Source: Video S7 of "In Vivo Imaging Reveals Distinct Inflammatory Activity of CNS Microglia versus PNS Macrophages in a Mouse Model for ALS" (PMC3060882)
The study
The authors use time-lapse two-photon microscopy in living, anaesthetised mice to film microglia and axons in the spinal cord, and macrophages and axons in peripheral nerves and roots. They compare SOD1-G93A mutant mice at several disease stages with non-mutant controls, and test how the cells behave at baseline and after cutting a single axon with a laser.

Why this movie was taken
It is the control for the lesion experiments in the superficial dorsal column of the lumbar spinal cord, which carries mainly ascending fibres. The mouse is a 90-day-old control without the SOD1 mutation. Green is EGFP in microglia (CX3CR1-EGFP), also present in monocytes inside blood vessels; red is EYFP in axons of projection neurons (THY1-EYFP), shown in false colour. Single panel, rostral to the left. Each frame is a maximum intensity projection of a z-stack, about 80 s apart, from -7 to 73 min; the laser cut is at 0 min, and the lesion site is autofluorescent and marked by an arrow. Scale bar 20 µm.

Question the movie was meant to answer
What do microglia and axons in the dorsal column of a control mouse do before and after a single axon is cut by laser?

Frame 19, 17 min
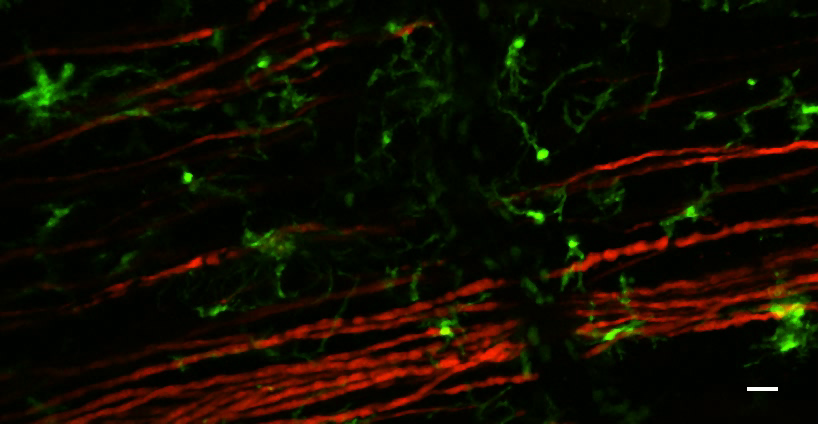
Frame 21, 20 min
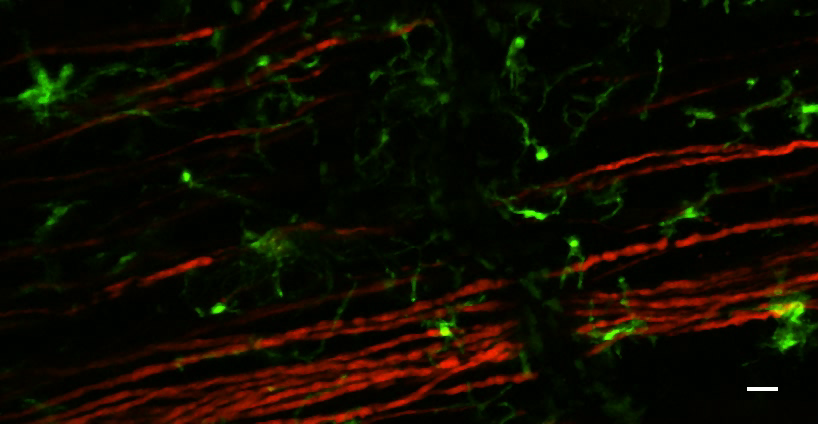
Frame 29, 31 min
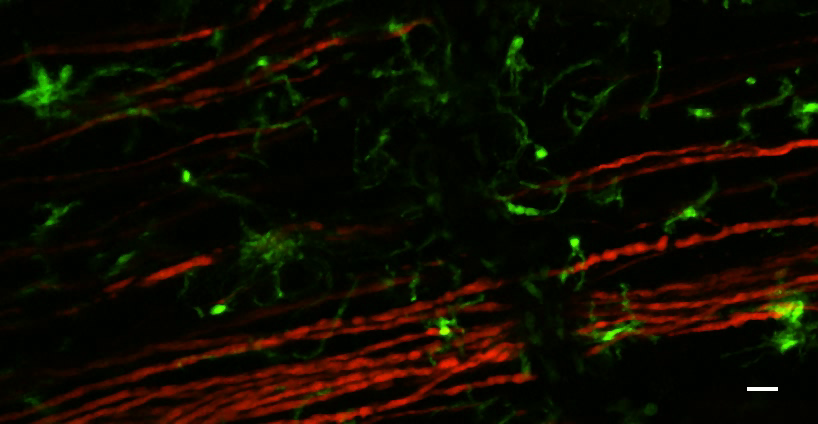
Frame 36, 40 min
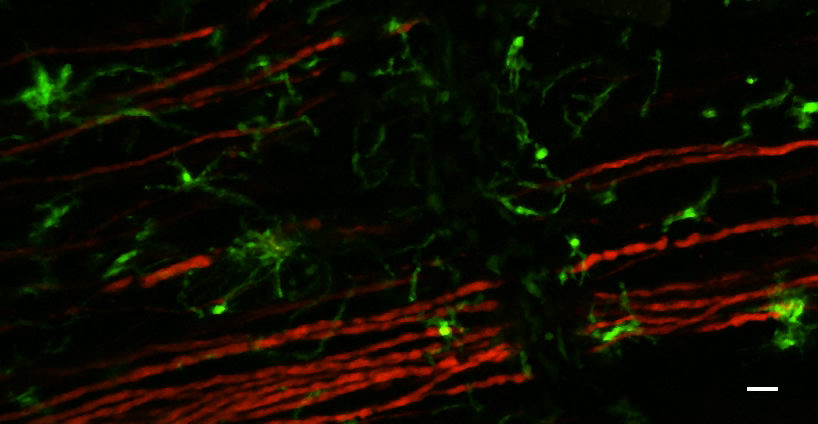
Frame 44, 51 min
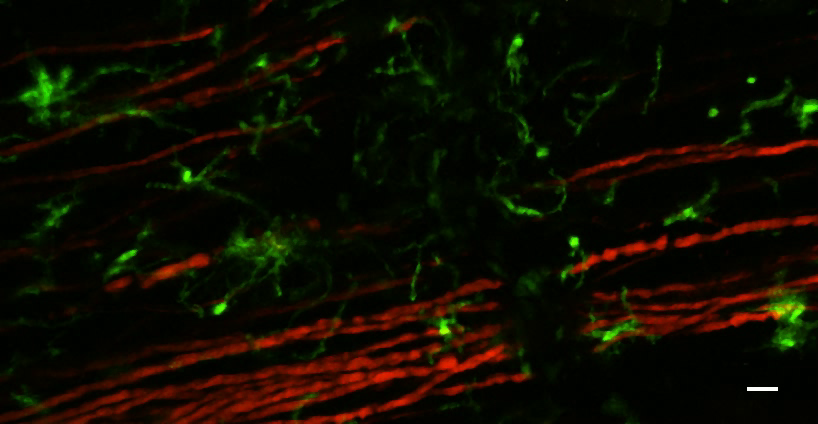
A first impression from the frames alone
A microglia away from the lesion converts to a bright body and then a nearly closed ring of processes. Seen: before about 13 min this cell has ordinary branched processes. From 15-31 min it becomes bright and elongated. From about 34 min a curved process sweeps caudally, and by 61-66 min it outlines a loop roughly 40 µm across that persists to the end. Over the same period the long thin process linking the cell above to its bulb-like end becomes faint. This is one of the largest shape changes outside the lesion, and the notes mention only the earlier body shift. Inference: the loop could surround a vessel branch or unlabelled structure, or respond to the fibre end beside it. It would then be a second, delayed response site rather than random surveillance.

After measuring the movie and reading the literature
Microglia shifts its body along an existing loop
In one healthy mouse spinal cord, one immune cell about 170 µm from a laser cut slid its cell body about 12 µm along its own curved branch, so that an arc already there before the cut came to look like a newly formed ring; why it moved is untested.

What cannot be tested comes first. There are no z-slices, no vessel label in this movie, and no uncut recording of the same length. So whether the loop is one cell, what it follows and whether the cut set it off stay open.

The first reader saw a microglia beside the vessel become a bright body and then a ring, and suggested a second, delayed response to the cut. Part is real, but the ring is not new.

Before the cut the cell already sits at the bottom of a cup. One arm runs left, another curls up to the red fibre, and a faint strand lies across the top. The brightest closed path measures 36 x 17 µm before the cut and 37 x 19 µm at about 50-57 min, with the gap in the same place. Coverage shows no step at 61-66 min. Against this, the area is 24% larger in the last three frames, which also fall on a brightness step, and the right arm gains an extension. Inner branches were few at the start, increased, then vanished; their loss late is part of why the arc stands out.

What truly changes is the cell body. In this one cell it slides about 12 µm along the arc, mostly between 17 and 28 min, and stretches. The streak is continuous, and the two nearest compact bodies move 2 µm or less. A brightest-point tracker gives 8.5-9.2 µm by the end.

Is it ordinary? Loops exist before the cut in 2 of 4 other movies (S1, S8). In S1 one vessel-edge cell also slides, but about 53 µm from its lesion and only after the cut. A last test went against a spontaneous reading: 0 of 30 kept bright spots moved over 5 µm before the cut in S1, S8 and S2, against 5 of 13 afterwards in S1. In this movie 6 of 16 moved over 8 µm, but four lie in two many-lobed edge cells where brightness shifts between lobes, and one is close to the lesion. That leaves this cell as the one compact mover far away, at 170 µm.

So a cut-driven move is possible, at about 35%; the distance, the vessel between and the still neighbours speak against it. The upper edge of the loop may belong to another depth or cell.

The source paper scores only the zone around the lesion, and Figure 3 crops this cell out. The nearest known result is cortical capillary-associated microglia that crawl along vessels over weeks. What is left is the speed and the distance, in one cell.

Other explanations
1. Movement triggered by the cut, on the existing arc (compatible with the best explanation; concerns cause only): about 35%. For: the main move starts about 17 min after the cut and goes roughly towards the lesion; 0 of 30 kept spots moved over 5 µm before the cut in S1, S8 and S2, against 5 of 13 after the cut in S1. Against: the cell is 170 µm from the lesion across a large vessel, while the S1 movers lie within about 70 µm of theirs (inferred from a check positions); the bulb cell and the cell below stay put. Only 6-7 min of baseline here. 
2. A newly built ring, as the first reader put it: about 5%. Against: the arc is there at -7 min. For: area growth and cleaner upper strand late. 
3. Upper edge of the loop is a process at another depth or of another cell, overlapping in projection: about 50%, compatible with the best explanation. For: the strand is faint, runs along the red fibre, the upper-left gap never closes and the right arm continues past it. 
4. Focus or display change alone: about 7%. For: intensity steps at frames 19 and 21 fall in the same window. Against: continuous slide over frames 19-27, neighbours unchanged. 
5. Response to the fibre end inside the loop: about 8%. For: red in the loop falls from 39 to 16 while the same fibre outside falls from 160 to 122. Against: this end is dim, and it rises to 22 when the display brightens in frames 58-60; could be focus.

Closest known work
Nearest, opened: PMC8421455 (Bisht 2021): cortical capillary-associated microglia with lined, wrapped and junctional positions; bodies crawl along or hop onto capillaries over weeks, and its text says about 5-8% of cortical microglia migrate daily. Same: vessel-side position and body relocation. Left as new: one spinal cord cell, a move over about ten minutes, along its own visible arc, 170 µm from an injury. 
PMC10952742 (opened): capillary- and pericyte-associated microglia, including in spinal cord; position held up to 28 days in cortex. No fast slide in the passages read. 
PMC13365027 (opened): body mobility in aged cortical slices, minimal in young ones. 
PMC8421408 (opened): commentary on Bisht. 
PMC7250868 (opened): phagocytic cups in spinal slices, which form and retract in minutes on processes; not a whole-cell arc. 
PMC3428282 (opened): same group, same lesion measure, processes and bodies not split. 
Grossmann 2002 on juxtavascular migration: known only from the reference list of PMC8421455, not opened.

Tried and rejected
Drift: at most 1.7 px against a 19 px move. A second cell appearing in place of movement: made unlikely by the continuous kymograph streak. Ring closing over time: gap fraction and coverage show no step, though area rises late. Random ellipse positions rarely match, but the ellipse was placed by eye, so this shows only that a loop is there. Colour bleed corrected with a measured green/red ratio of 0.156. Spontaneous movement as the default: I expected body moves before the cut in the other movies and found 0 of 30 kept spots above 5 µm, so I no longer treat the move as ordinary surveillance. Limits of that test: windows of about 15-44 min in other mice, two of the three shorter than this movie. Pre-cut patch correlations in S1 and S8 (medians 0.93, 0.95) also show less change than here, but other mice and magnifications. Large apparent moves in the two many-lobed edge cells were set aside after looking at them. Searches found no direct match.

